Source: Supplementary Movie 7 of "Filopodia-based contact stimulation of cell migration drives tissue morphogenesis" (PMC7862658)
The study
The authors remove testes from Drosophila pupae 33 h after puparium formation, keep them in organ culture and film the nascent muscle cells (myotubes) on the testis surface. In normal development these cells move from the testis base towards its apical end. The authors test the role of actin regulators using drugs, RNAi and laser ablation.

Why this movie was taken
It is the test of formins, proteins that nucleate actin filaments. The testis is treated with the pan-formin small-molecule inhibitor SMIFH2 (10 µM); when the drug was added relative to the first frame is not stated. mef2-Gal4 drives both markers in the myotubes. The two panels show the same testis in greyscale: left, LifeAct-EGFP (filamentous actin); right, mCD8-RFP (cell membranes). Spinning-disc z-stacks were taken every 5 min; the printed clock runs from 0 to 420 min. Scale bar 50 µm. Base and apex are not labelled, and there is no untreated control in this file.

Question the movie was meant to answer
What happens to the shape, protrusions and position of the myotubes over 7 h when formins are inhibited?

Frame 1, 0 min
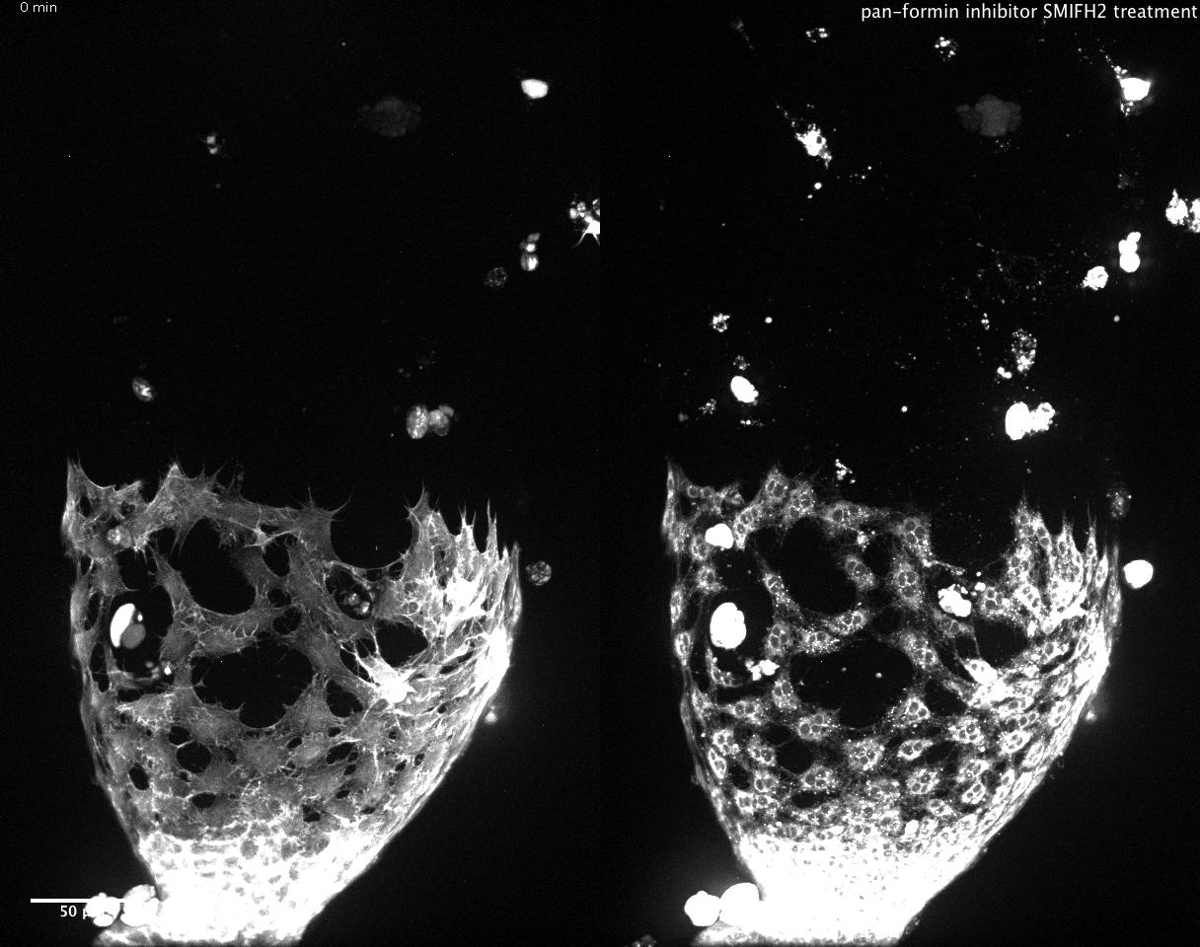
The system is a sheet of nascent muscle cells that will wrap the pupal testis. These myotubes normally spread from the base towards the apical end as a connected group, keeping contact with neighbours while exploring the substrate with actin-rich protrusions. Formins nucleate and elongate unbranched actin filaments, the kind that fill filopodia, whereas Arp2/3 builds branched networks; SMIFH2 therefore asks how far protrusion and advance depend on formins, though it can also inhibit some myosins.

The myotubes are part-way through covering the testis. They are crowded and bright at the narrow end, presumably the base, and stop at a ragged front with unlabelled, presumably bare, testis surface ahead. mCD8-RFP outlines clusters of round, dark compartments within the cells, probably several nuclei each, as expected of small syncytia formed by fusion. LifeAct shows that spiky, filopodia-like protrusions still exist at the front and around the holes between cells, along with filament bundles in the cell bodies. Towards the front the cells are stretched into strands around large gaps, while nearer the base they are more closely packed.

Because the time of drug addition is unknown, these protrusions may predate inhibition or persist despite it, and the gaps cannot yet be attributed to SMIFH2.

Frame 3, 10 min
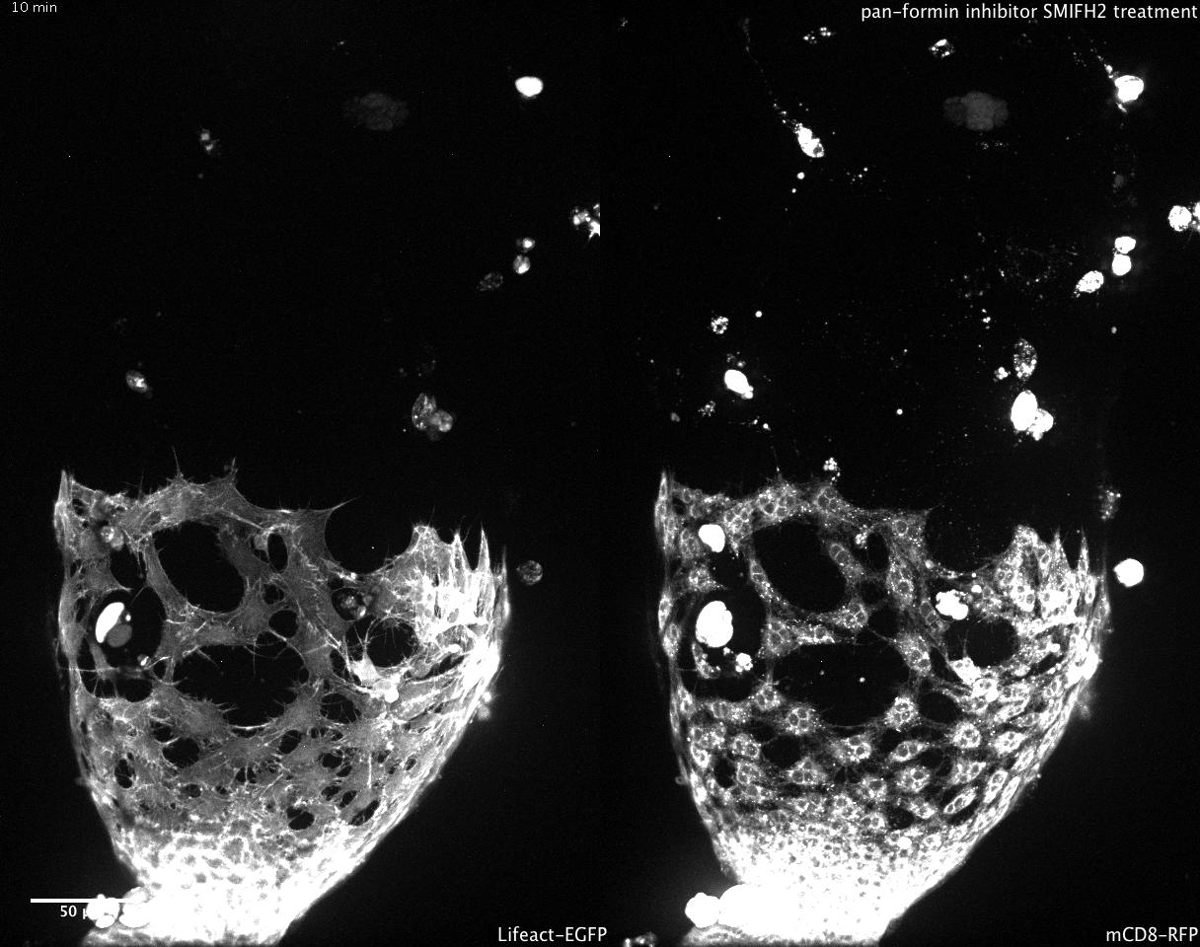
The myotubes remodel their edges but lose ground on one side: on the flank with the tall spikes, the sheet margin withdraws toward the base by roughly 8 µm in these 10 minutes relative to the nearest debris, while the front over the middle of the testis stays about where it was. The testis itself shifts and turns a little in culture, so two frames later is too soon to call this sustained retraction.

Broad pointed extensions on that flank have shortened, leaving concave, sail-like margins between anchored corners. Such arcs suggest cortical tension pulling between attachment points, probably from actomyosin. Thin LifeAct-positive spikes still project from these edges and into the gaps, so filopodia-like protrusion has not been abolished; whether residual formin activity, other actin assembly factors or incomplete drug action supports it cannot be told.

The strongly LifeAct-positive, compact cell group beside one large gap has spread out, with fine processes radiating from it, while that gap became rounder. The other large gaps persist and mCD8-RFP shows neighbours still joined around them, so the network is rearranging without breaking up.

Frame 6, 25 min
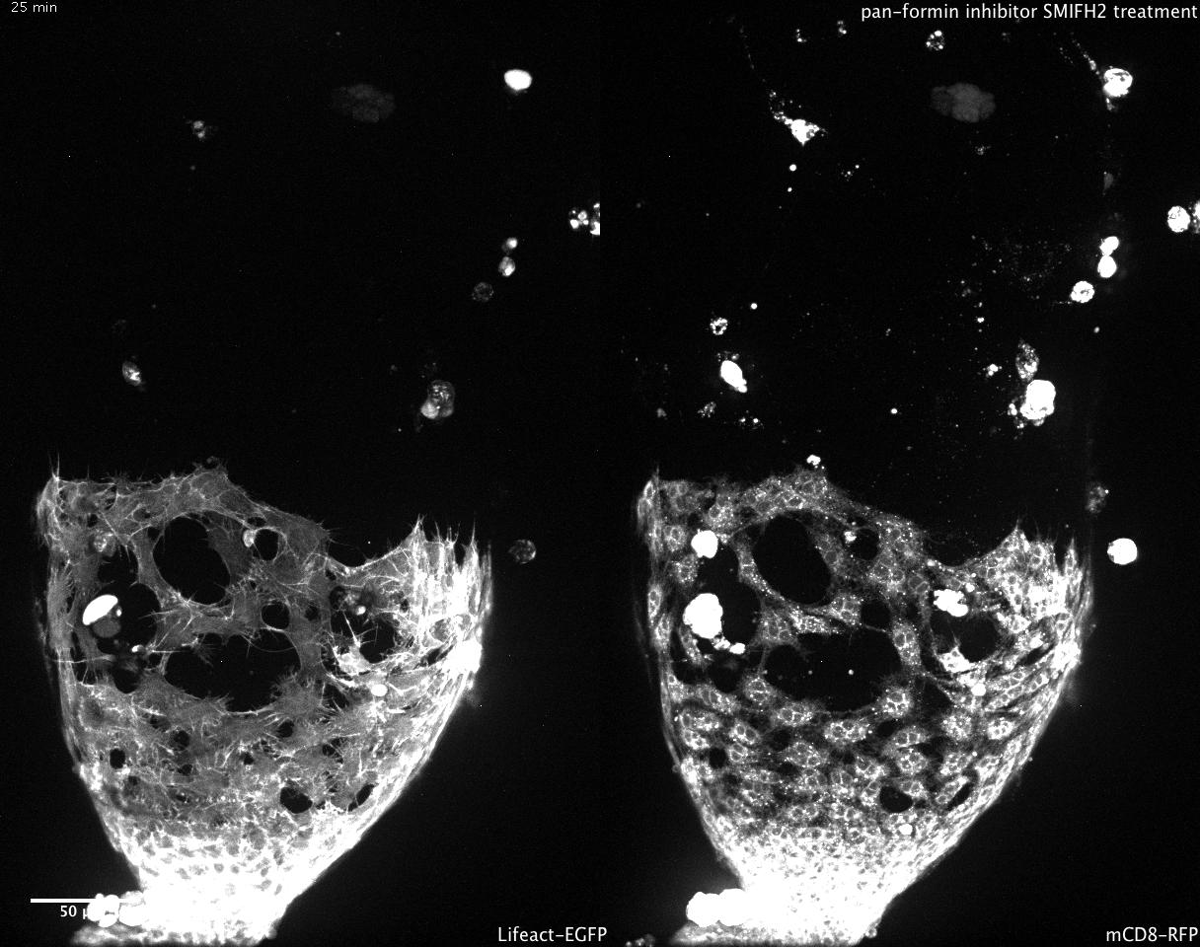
The myotube sheet is consolidating rather than advancing: once the testis's own drift is allowed for, the front has gained no clear ground. The prominent pointed extension beside the deep frontal bay survives until 15 min, then collapses by 20 min, leaving a blunter margin with short LifeAct-positive spikes. The bay therefore becomes shallower mainly because its corner withdraws. Losing one anchor while cortical tension continues would explain so quick a recoil. The broad spikes on the steep flank are also less separated, while fine protrusions persist.

Nearer the base, several small gaps between myotubes shrink or disappear, and the cells form a more continuous LifeAct-positive layer. Their mCD8-RFP-outlined cell bodies remain distinct, so this looks like cell edges spreading into contact, not evidence of new fusion. Arp2/3-driven spreading could support this despite formin inhibition, but that is a guess. The largest gaps remain open, so closure so far favours small spaces where neighbouring edges are already close.

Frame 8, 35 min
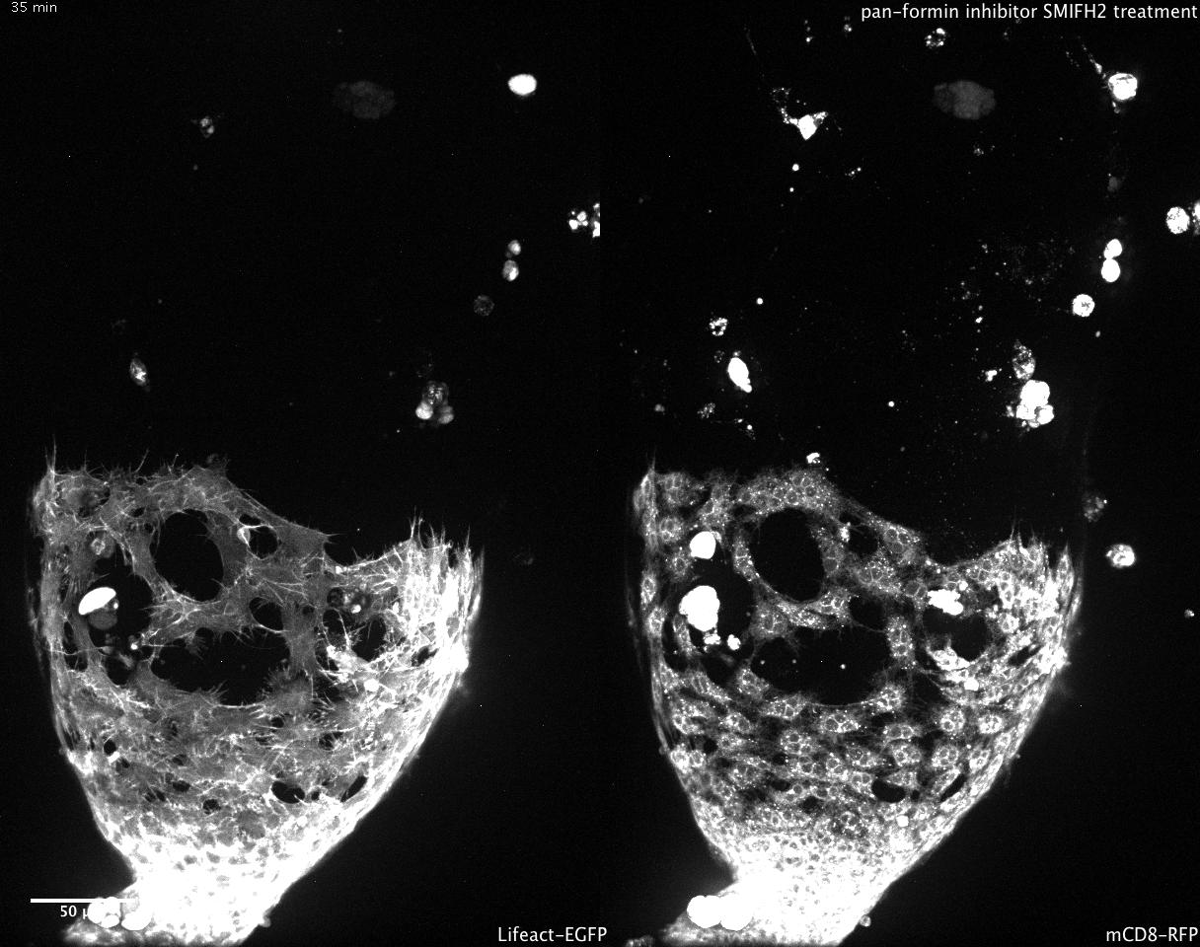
The myotubes keep exchanging protrusions and contacts without turning this activity into net advance. Allowing for the testis's sideways drift, the front holds its position while thin LifeAct-positive spikes become more conspicuous along the upper margin and persist on the steep flank. Filopodia-like protrusion therefore continues in the drug's presence, if SMIFH2 was already acting. Spikes alone do not move a cell: their adhesions must hold while the body follows, so the limit may lie in anchorage or pulling rather than in protrusion itself.

Gap remodelling is local and not uniformly closing. The strongly LifeAct-positive cell group keeps processes extended into its neighbouring gap, which now looks smaller and partly subdivided. By contrast, the small hole above the largest gap widens, and the two largest openings change little. The mCD8-RFP-labelled bridges between them remain intact, suggesting that neighbouring cells pull on a still-connected network, with spreading and probable actomyosin tension locally winning in different places.

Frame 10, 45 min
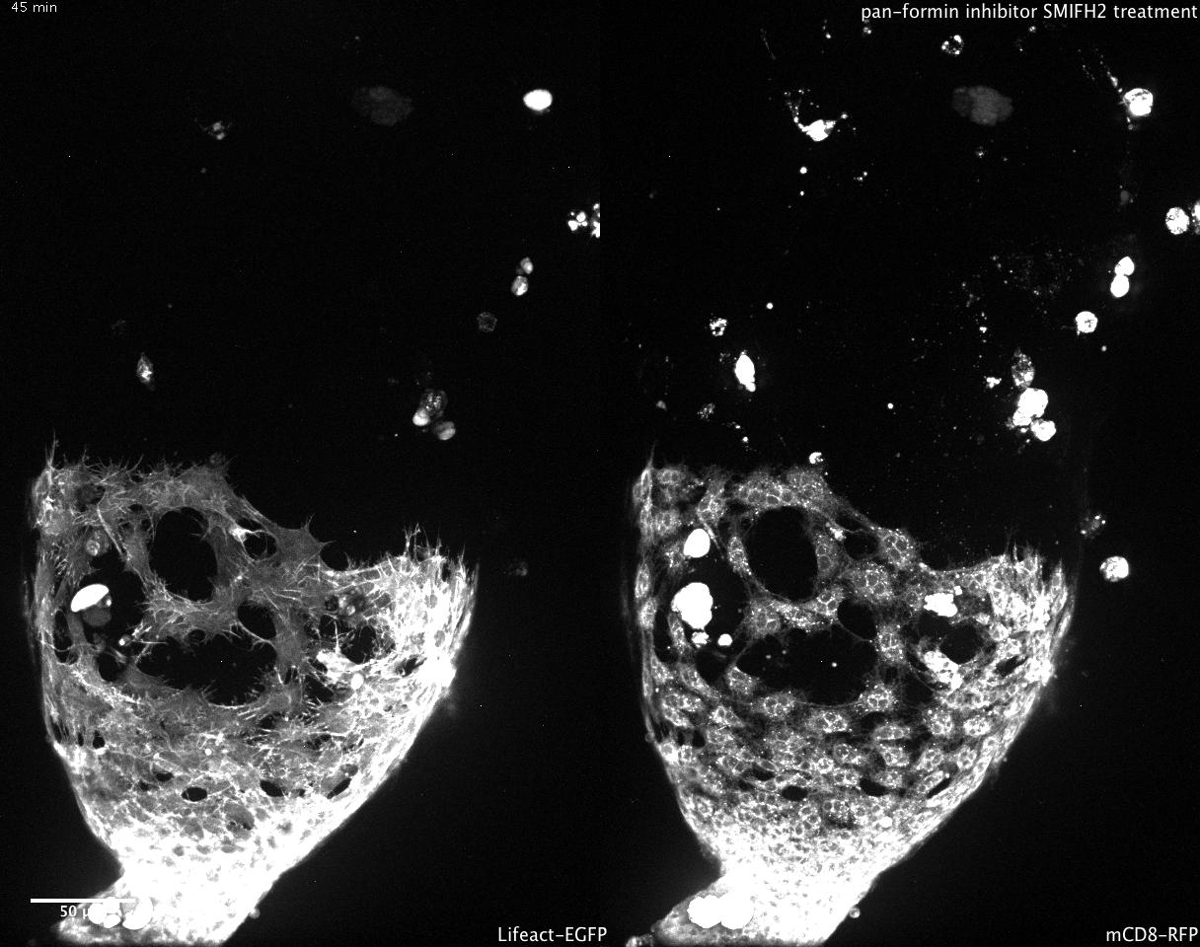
The myotubes at the front are still being pulled into shape by their attachments rather than carried forward. The cell at the corner of the frontal bay held a nearly straight margin at 35 min. By 45 min it has become star-shaped, with concave edges slung between several LifeAct-positive points, and the bay beside it has deepened again. Most of this happens in the last 5 min, as expected if a taut edge loses some adhesions while others hold. The remaining margin keeps its fine spikes but gains no clear ground.

Behind the front, tension probably also prevails at the central small gap, which widens and rounds up. The strand running from it toward the base narrows and opens slits where it meets the next cell, so that contact is weakening but not broken. Nearer the base, the most obvious hole shrinks while a neighbouring one becomes more distinct, so my earlier impression that small gaps preferentially close holds only in places.

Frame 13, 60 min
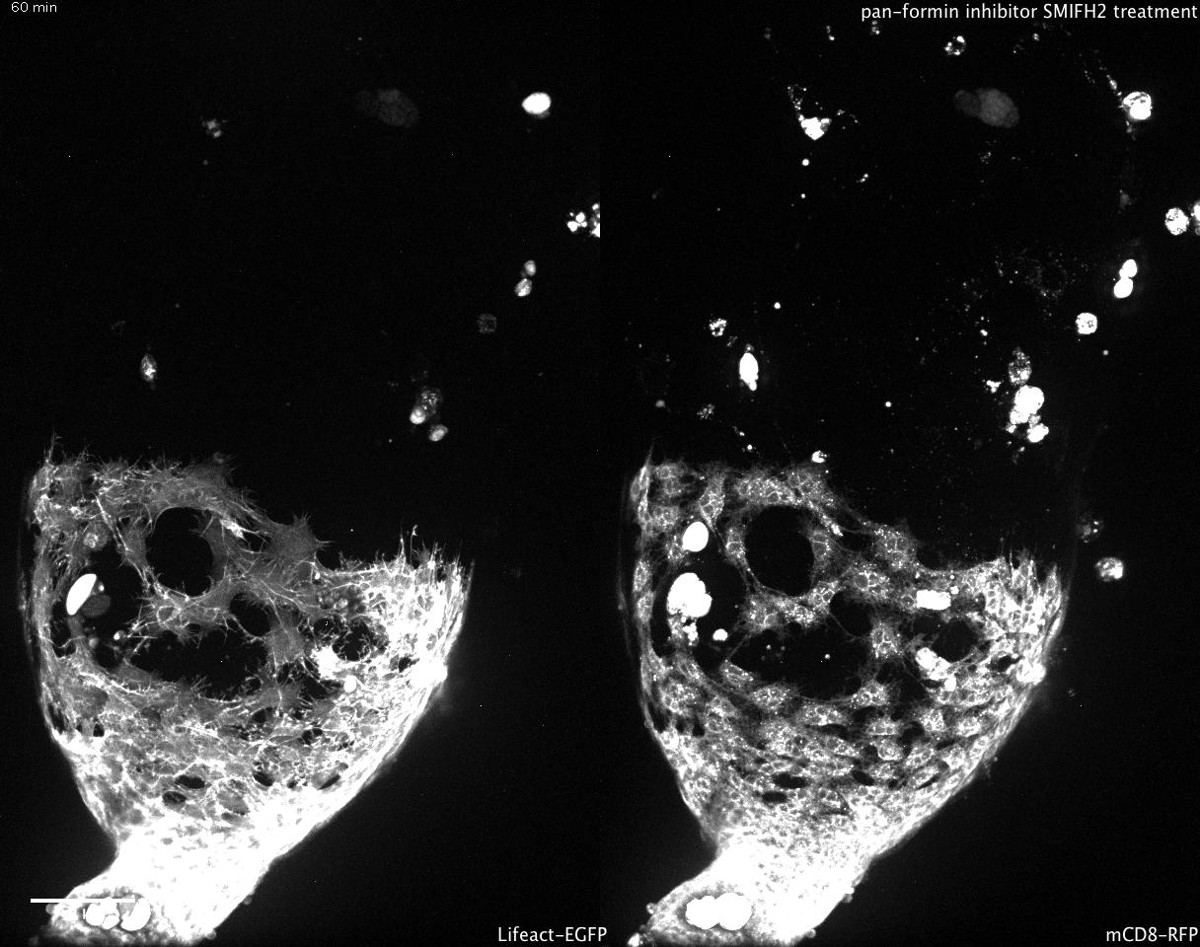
The myotubes hold their front but lose cohesion behind it. The star-shaped corner cell keeps its anchored points and fine LifeAct-positive spikes, so that configuration is stable for now, while the crowded flank beside the bay becomes slightly flatter and lower, with no forward gain.

Contacts are weakening most around the central gap. By 55 min, the myotube strand running toward the base meets the next cell largely through thin spiky processes, and it remains so at 60 min. The gap beside the strongly LifeAct-positive cell group reopens into a rounder, spike-lined space. Nearer the base, LifeAct picks out a more net-like pattern with small slits, but the open area there does not grow, and processes subdivide one hole. Loss of contact is therefore local to the stretched cells, and the crowded basal layer stays closed. The base itself also draws in: the outline pinches into a neck about 64 µm wide, and its notch rises by about 10 µm over these 15 min. Such narrowing would crowd the basal cells and could help keep their gaps shut.

Probably the stretched cell bodies are pulling in faster than spreading edges can restore contact; shape change, or formin inhibition reducing cell-cell adhesion, could do the same. Filopodia-like spikes persist throughout, so loss of protrusion alone does not explain the weakened contacts.

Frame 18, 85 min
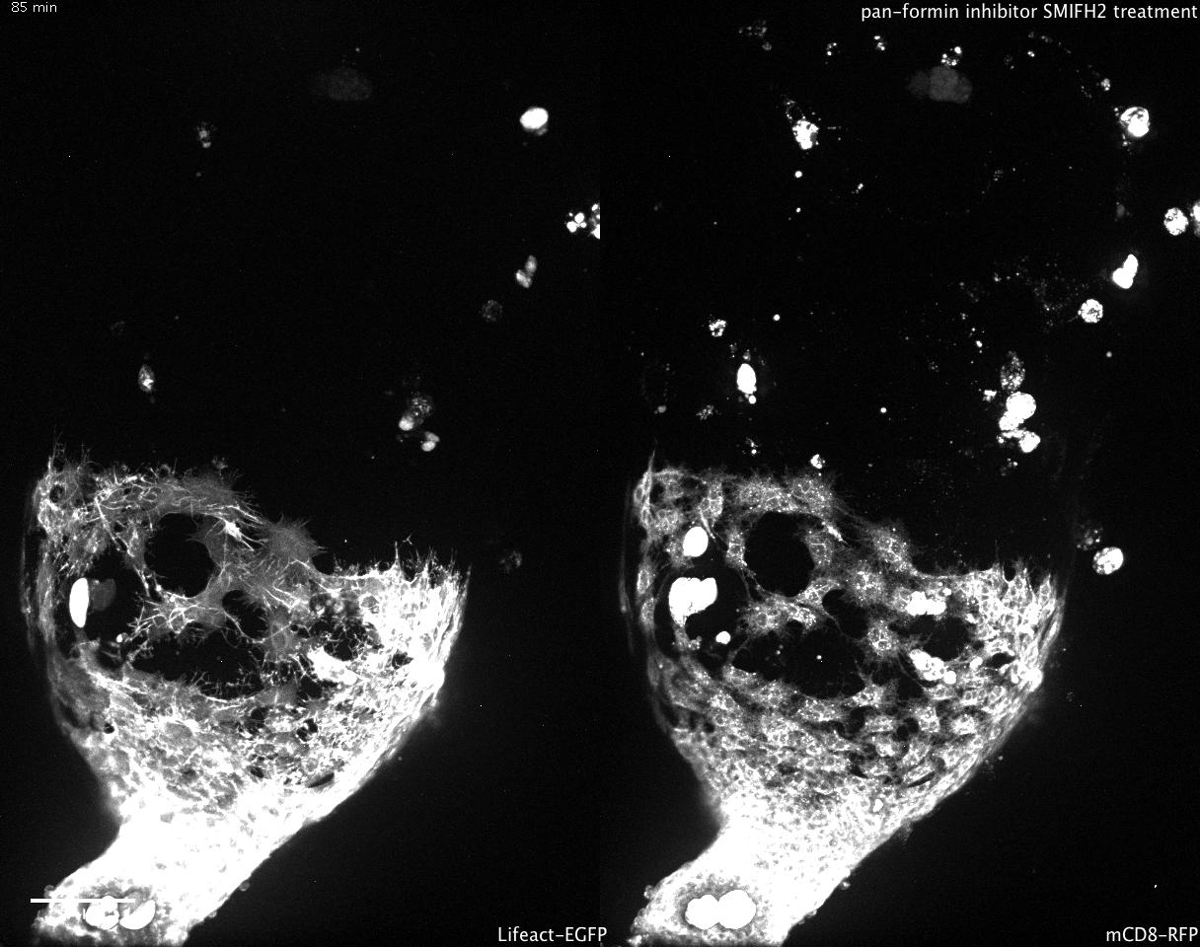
The myotubes keep their filopodia-like spikes but still gain no ground, and the organ they cover is changing shape beneath them. The notch between testis and narrow base climbs about 10 µm toward the apex in these 25 min, so a stalk now stands out from the rounder testis body. The stalk is probably the seminal vesicle or its junction, since myotubes are known to reach the testis along the seminal vesicle (PMC5769643). Contraction of the muscle layer could squeeze the organ; tilting of the explant could mimic it. The front's small shift toward the base is matched by debris just ahead but not by debris beside the flank, so cell retraction on the flank cannot be excluded.

Behind the front, two behaviours separate. Myotubes close to the narrow base nearly close the conspicuous hole there, so the layer stays largely continuous. Further forward, mCD8-RFP shows cell bodies more clearly set apart by dark spaces, while LifeAct-positive processes bridge many of them. The central gap becomes angular and partly crossed by processes instead of continuing to round up, so tension is not winning everywhere.

LifeAct bundles also stand out more along the upper strands, probably because filaments align under load. Compaction near the base may explain the difference: packed cells can reseal contacts, whereas stretched cells rely on thin bridges. Wholesale detachment has not occurred.

